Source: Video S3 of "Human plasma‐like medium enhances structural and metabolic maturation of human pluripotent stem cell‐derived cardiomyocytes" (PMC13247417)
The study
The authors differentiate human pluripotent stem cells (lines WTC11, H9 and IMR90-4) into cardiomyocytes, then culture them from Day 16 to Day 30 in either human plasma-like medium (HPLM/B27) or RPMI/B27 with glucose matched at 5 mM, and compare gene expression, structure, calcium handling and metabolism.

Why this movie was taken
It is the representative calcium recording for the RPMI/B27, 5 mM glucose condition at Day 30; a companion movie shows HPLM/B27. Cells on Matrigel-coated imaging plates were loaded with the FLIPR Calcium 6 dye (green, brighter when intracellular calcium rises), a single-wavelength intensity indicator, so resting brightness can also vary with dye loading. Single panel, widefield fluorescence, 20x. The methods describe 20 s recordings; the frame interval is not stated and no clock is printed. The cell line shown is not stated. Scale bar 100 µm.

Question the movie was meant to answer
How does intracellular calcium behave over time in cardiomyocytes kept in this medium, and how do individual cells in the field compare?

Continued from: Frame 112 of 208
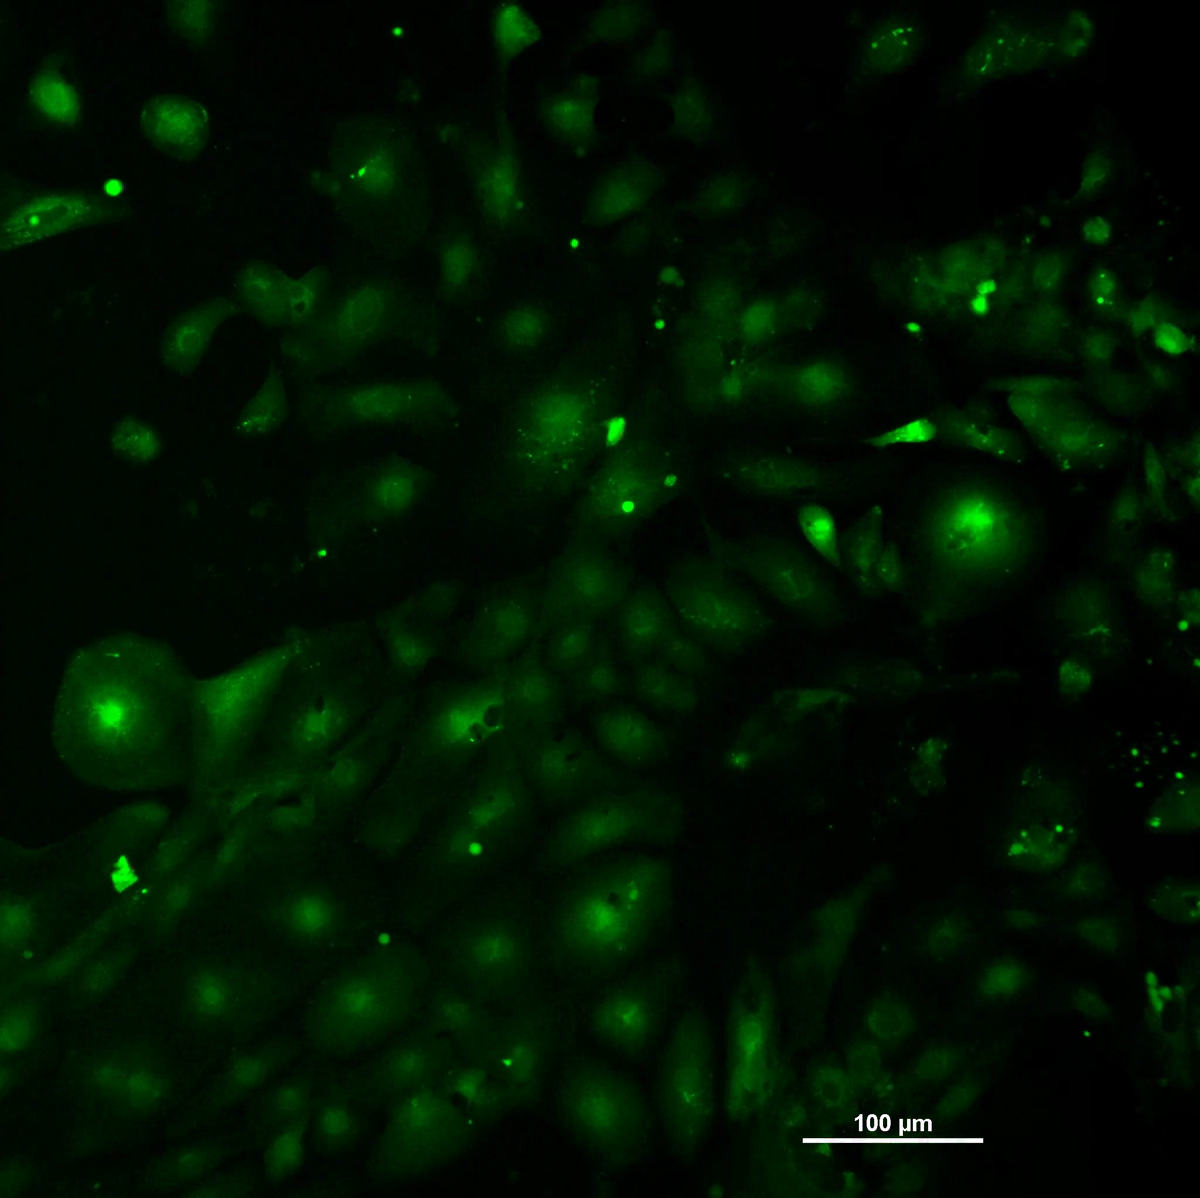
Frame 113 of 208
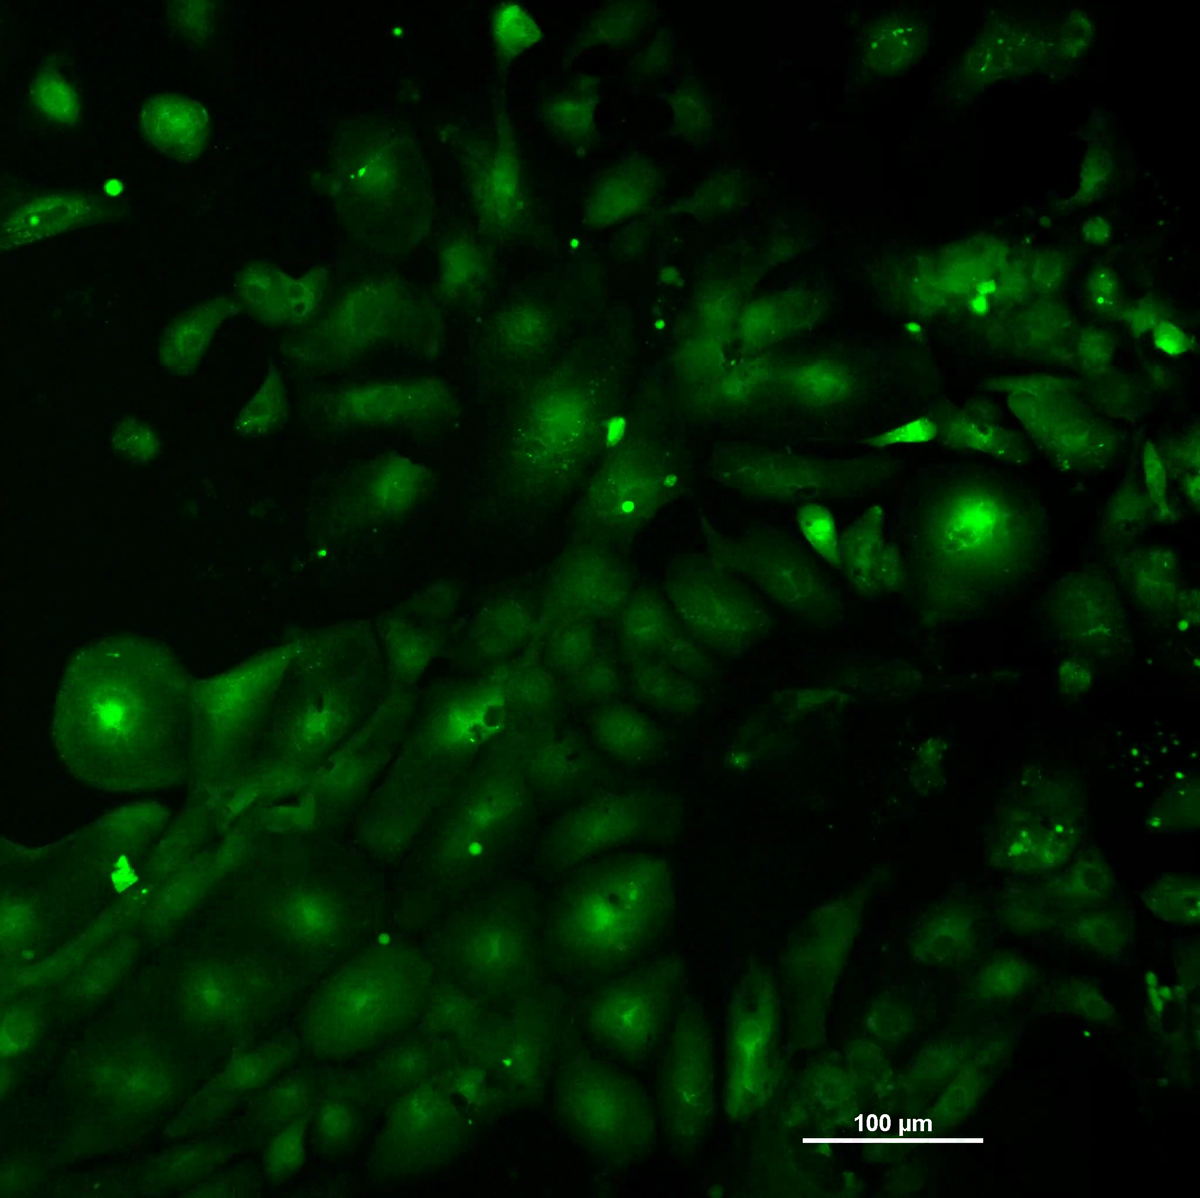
The sheet fires its seventh beat, right on the 13-frame rhythm. Between frames 112 and 113, Calcium 6 signal jumps through the outer cytoplasm of most of its myocytes, the cells above it, the crowded upper cluster and the large round cell, consistent with one conducted action potential releasing sarcoplasmic reticulum calcium throughout the group. A 13-frame interval, about 1.25 s if the movie spans 20 s, again follows a long gap. A steady pacemaker with occasional dropped beats would do this, and so would a second pacemaker that sometimes adds a beat between the cluster-led ones.

The lower cluster rises in the same frame, its cytoplasm reappearing around darker nuclei, as it did at the fourth beat. It thus joins every beat of the sheet but leads only some, so the gap conducts and the entry route varies.

The triangular cell and its round neighbour rise with the group. One isolated far-edge cell begins to rise near frame 111, ahead of the sheet, which suggests a link through cells outside the field or a strong rhythm of its own. The round far-edge cell happens to fire at the same frame as the sheet.

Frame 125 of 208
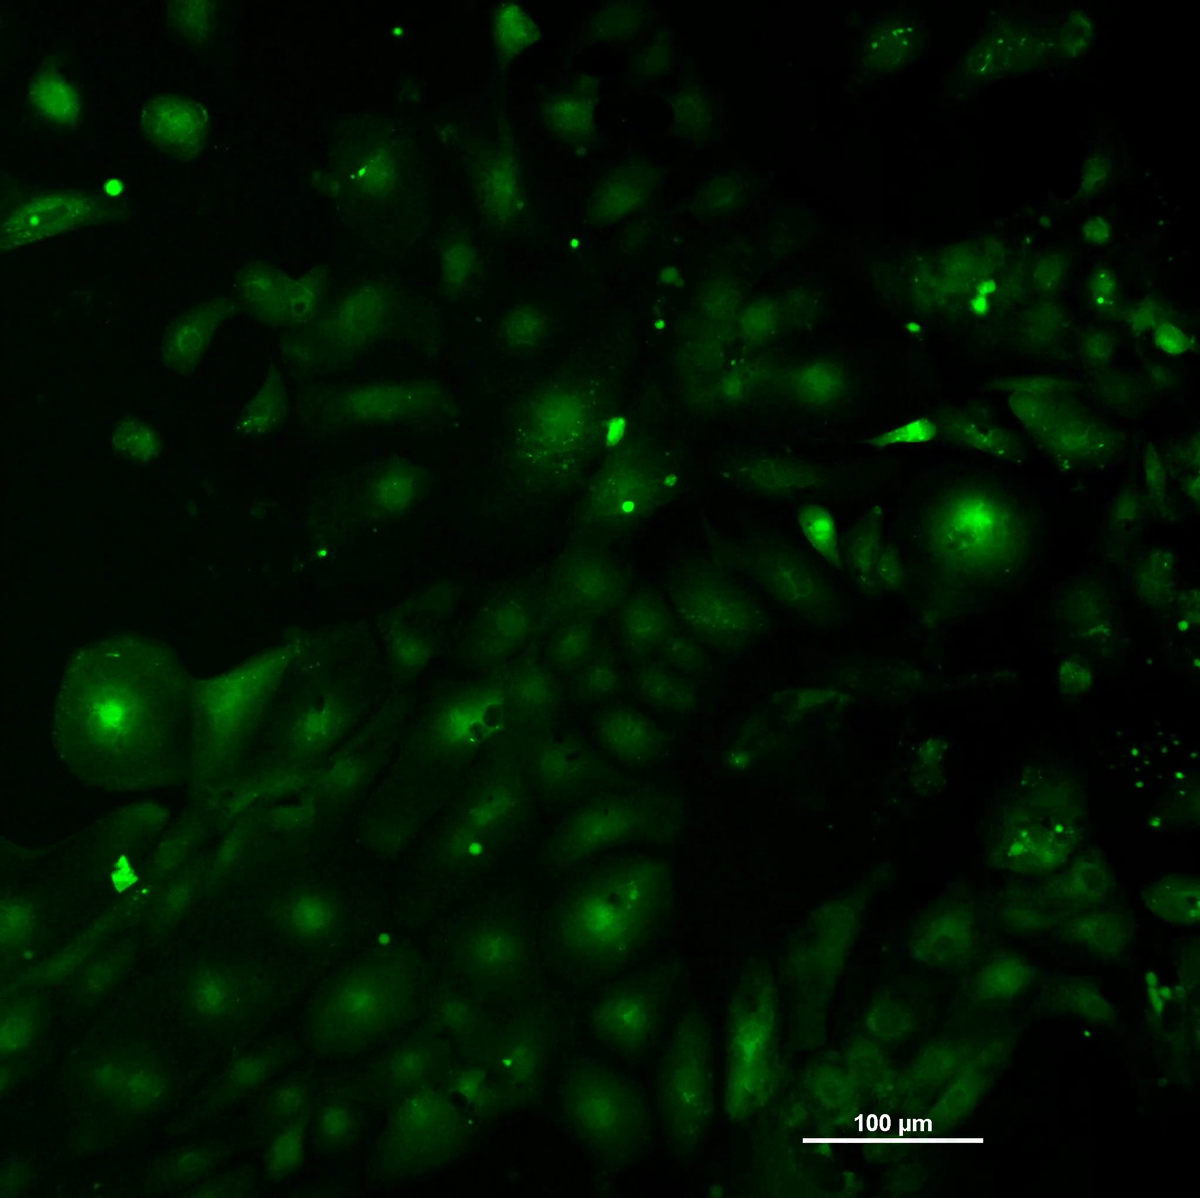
The sheet clears its seventh calcium transient and returns to a low phase. Calcium 6 signal stays high through about frame 117, falls most between frames 117 and 121, then sinks slowly to frame 125. This high phase followed by a fast-then-slow fall matches earlier beats, so a short preceding rest does not visibly slow clearance by SERCA and the exchanger. The upper cluster and the outer cytoplasm of the large round cell fade with the sheet. The next beat on the 13-frame rhythm is only now due.

The bright compact cell beside the upper cluster dims with them, and most other compact cells now show smaller cycles too as bleaching brings them out of saturation. They are probably live, coupled myocytes, though haze from their neighbours could contribute.

The lower cluster clears its seventh transient by about frame 121 and rests, then fires at frame 125 while the sheet is still low. That is 27 frames after its last lead at frame 98, although it fired with the sheet in between. The intervening beat evidently did not reset whatever drives this lead.

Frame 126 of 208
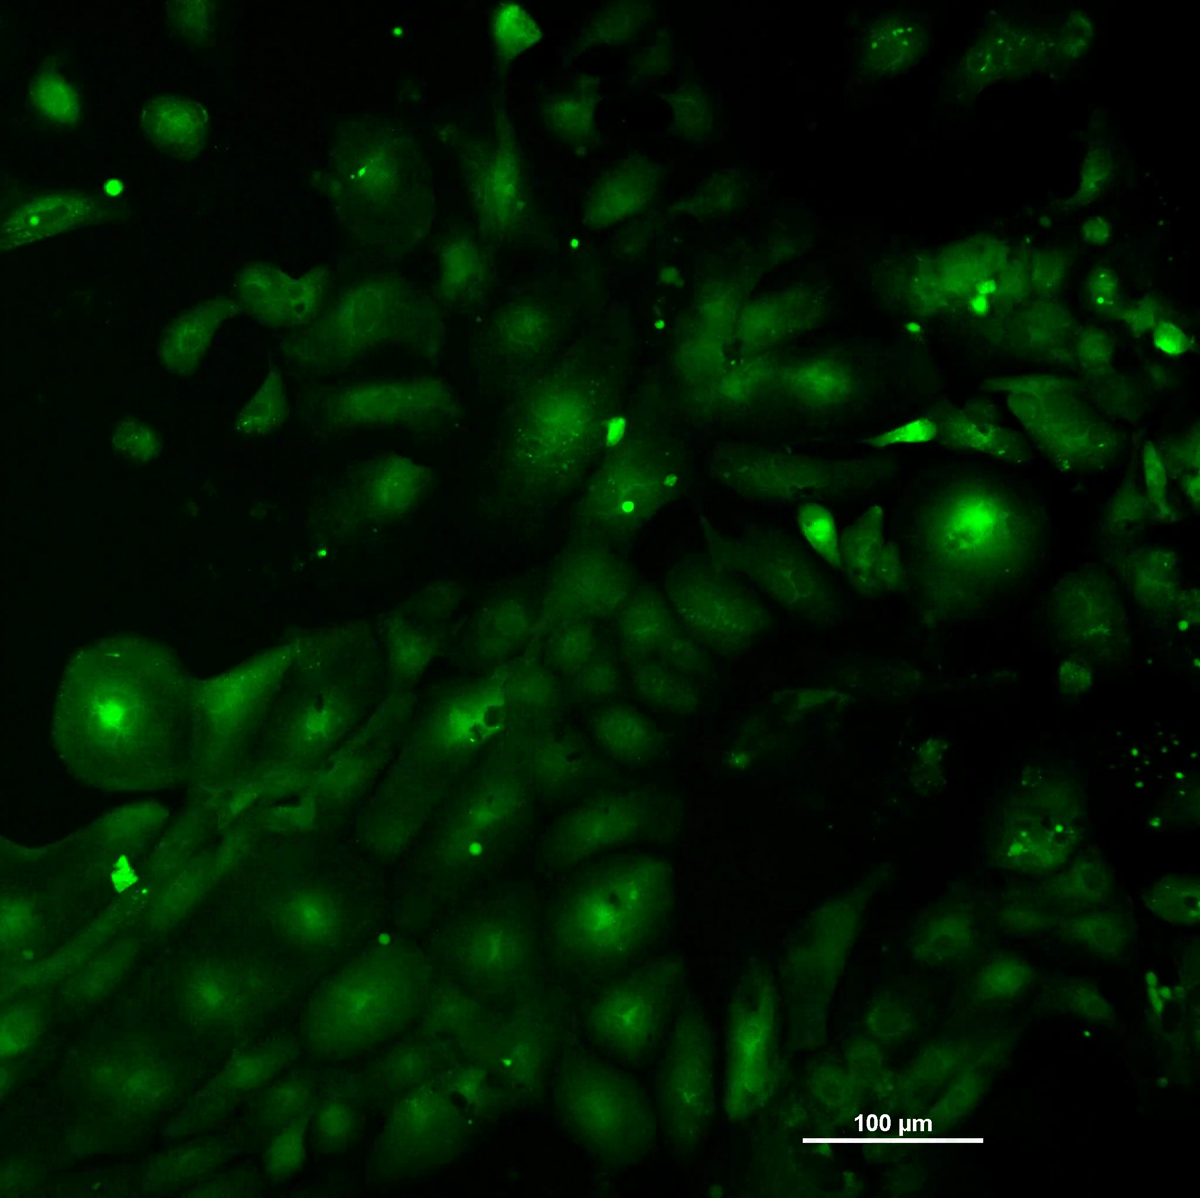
The sheet fires its eighth beat, again 13 frames after the last (about 1.25 s if the movie spans 20 s). In one frame, Calcium 6 signal refills the outer cytoplasm of its myocytes, the cells above it, the crowded upper cluster and the large round cell, as expected when a conducted action potential triggers sarcoplasmic reticulum release. A spindle cell beyond the upper cluster also brightens along its thin process, as it did at earlier beats, so the coupled group reaches out to it.

The lower cluster fired one frame earlier and barely changes now, so this beat too probably entered from its side. Cluster-led beats reach the sheet at frames 19, 46, 73, 100 and 126, every 26 to 27 frames. The fourth and seventh beats, at 60 and 113, fall midway and reach the cluster and the sheet together, while no mid-interval beat came near 33 or 86. Two pacemakers, the second firing or conducting only at some cycles, would produce this; one pacemaker with shifting routes remains possible. The next cluster-led beat is predicted near frame 153.

The triangular cell and its round neighbour rise with the sheet, while two isolated far-edge cells stay silent.

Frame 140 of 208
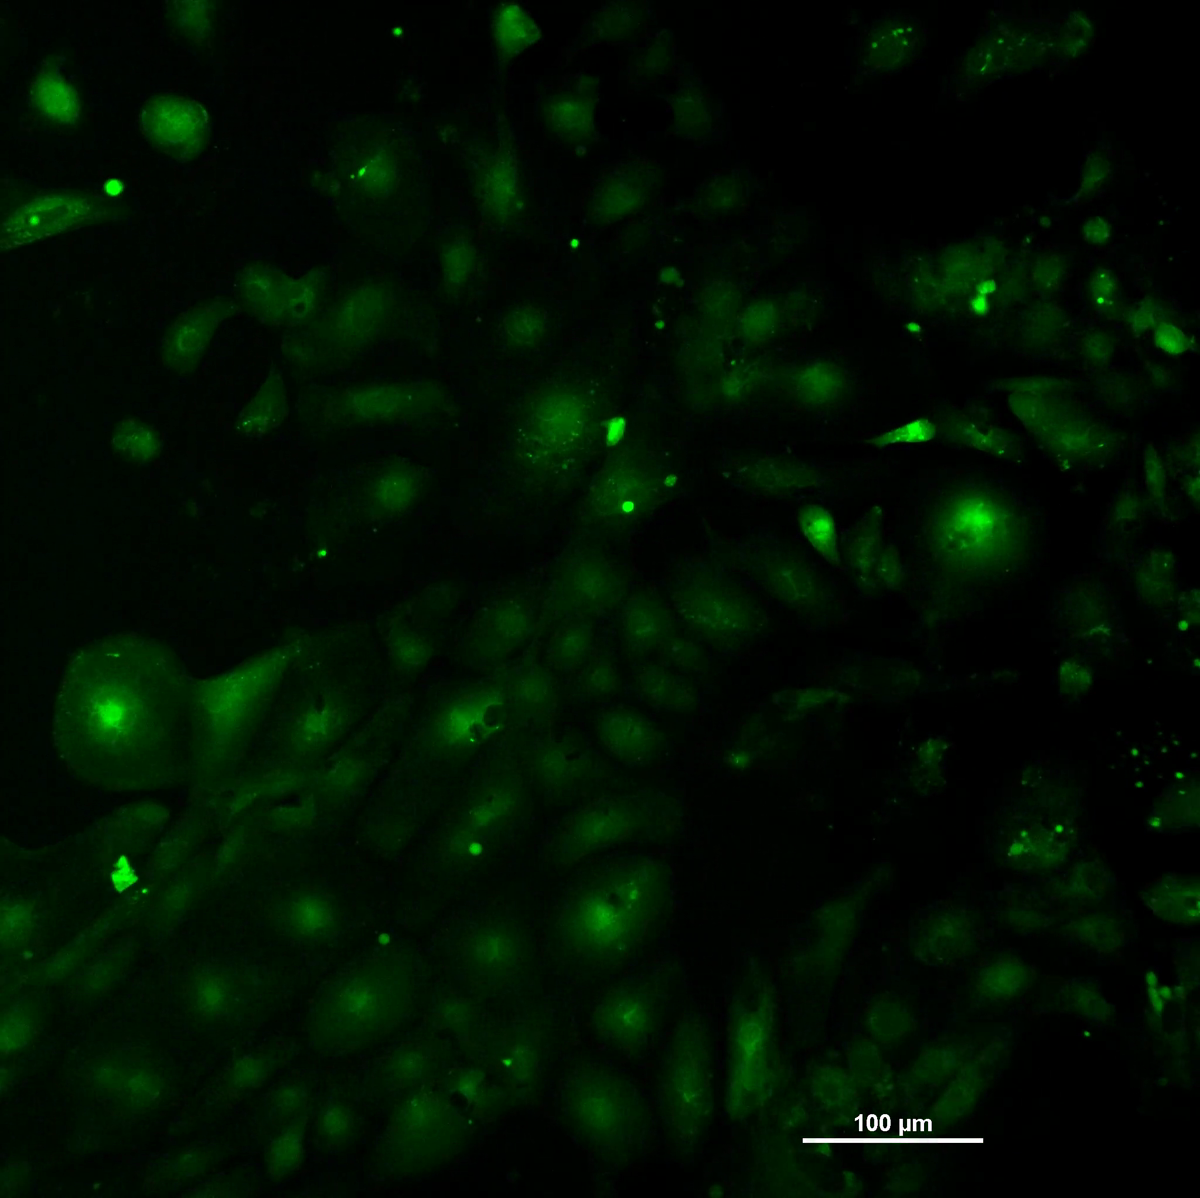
The sheet clears its eighth calcium transient and stays quiet when the next short-interval beat was due. Calcium 6 signal remains high at frame 128, is falling by frame 131, drops clearly by frame 133 and changes little after frame 135. The crowded upper cluster and the outer cytoplasm of the large round cell fade with it. No upstroke has come in the sheet by frame 140, 14 frames after the last, so the mid-interval beat is late or absent.

A late beat looks more likely. At frame 140 the outermost myocytes of the lower cluster have just begun to rise, as they did before other beats, although the cluster had cleared its eighth transient along with the sheet. One isolated far-edge cell, which has preceded several beats, also jumped at frame 137.

The round far-edge cell beside it fires at frame 134, well before either. It last fired at frame 113, and its beats at 74, 95, 113 and 134 fall every 18 to 21 frames regardless of the sheet, as expected of spontaneous calcium cycling in an uncoupled myocyte.

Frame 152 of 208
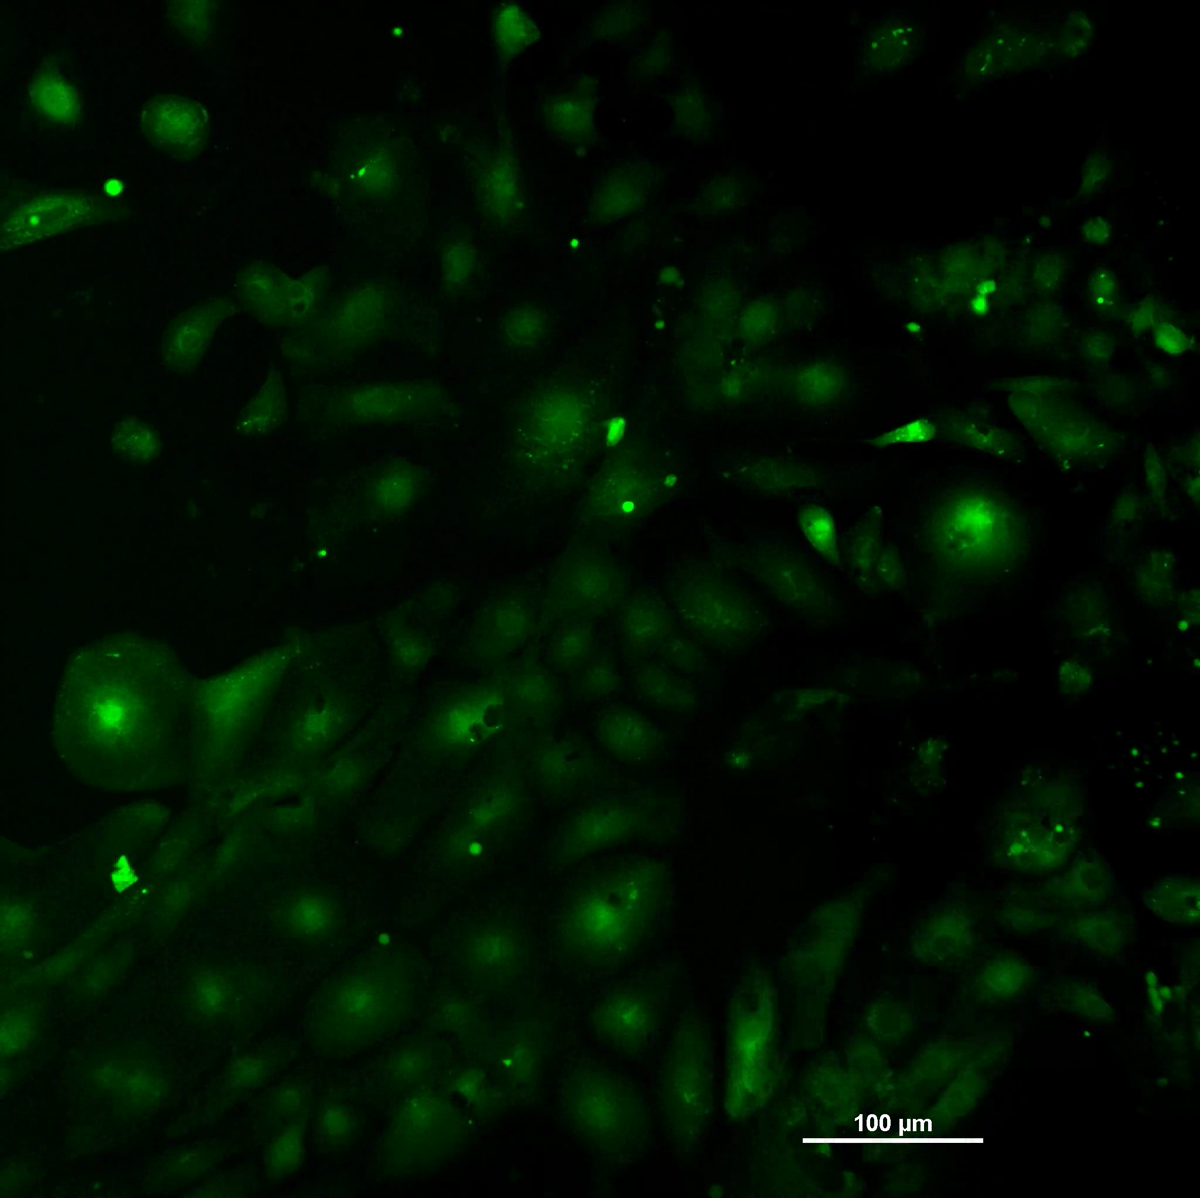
The sheet fires its ninth beat at frame 141 and clears it by frame 152. Calcium 6 signal jumps in the sheet, the cells above it, the crowded upper cluster and the large round cell, stays high at frame 144, falls through frames 146 to 148 and changes little after frame 150. This beat came 15 frames after the eighth, late but not skipped. Variable timing of a second pacemaker, or conduction that is delayed at some beats and lost at others, fits better than a fixed block. The far-edge cell that jumped at frame 137 preceded the sheet by four frames, its longest lead so far.

Only the outermost lower-cluster myocytes led this beat; the inner ones rose with the sheet. The cluster cleared its calcium in about half the time it took the sheet, then fired again at frame 152 while the sheet rests. Its leads near frames 18, 45, 71, 98, 125 and 152 keep a 26- to 27-frame spacing, unshifted by the late ninth beat that it also joined. A pacemaker inside the cluster should normally be reset by such a beat, so the source may lie beyond the cluster or be protected from invasion.

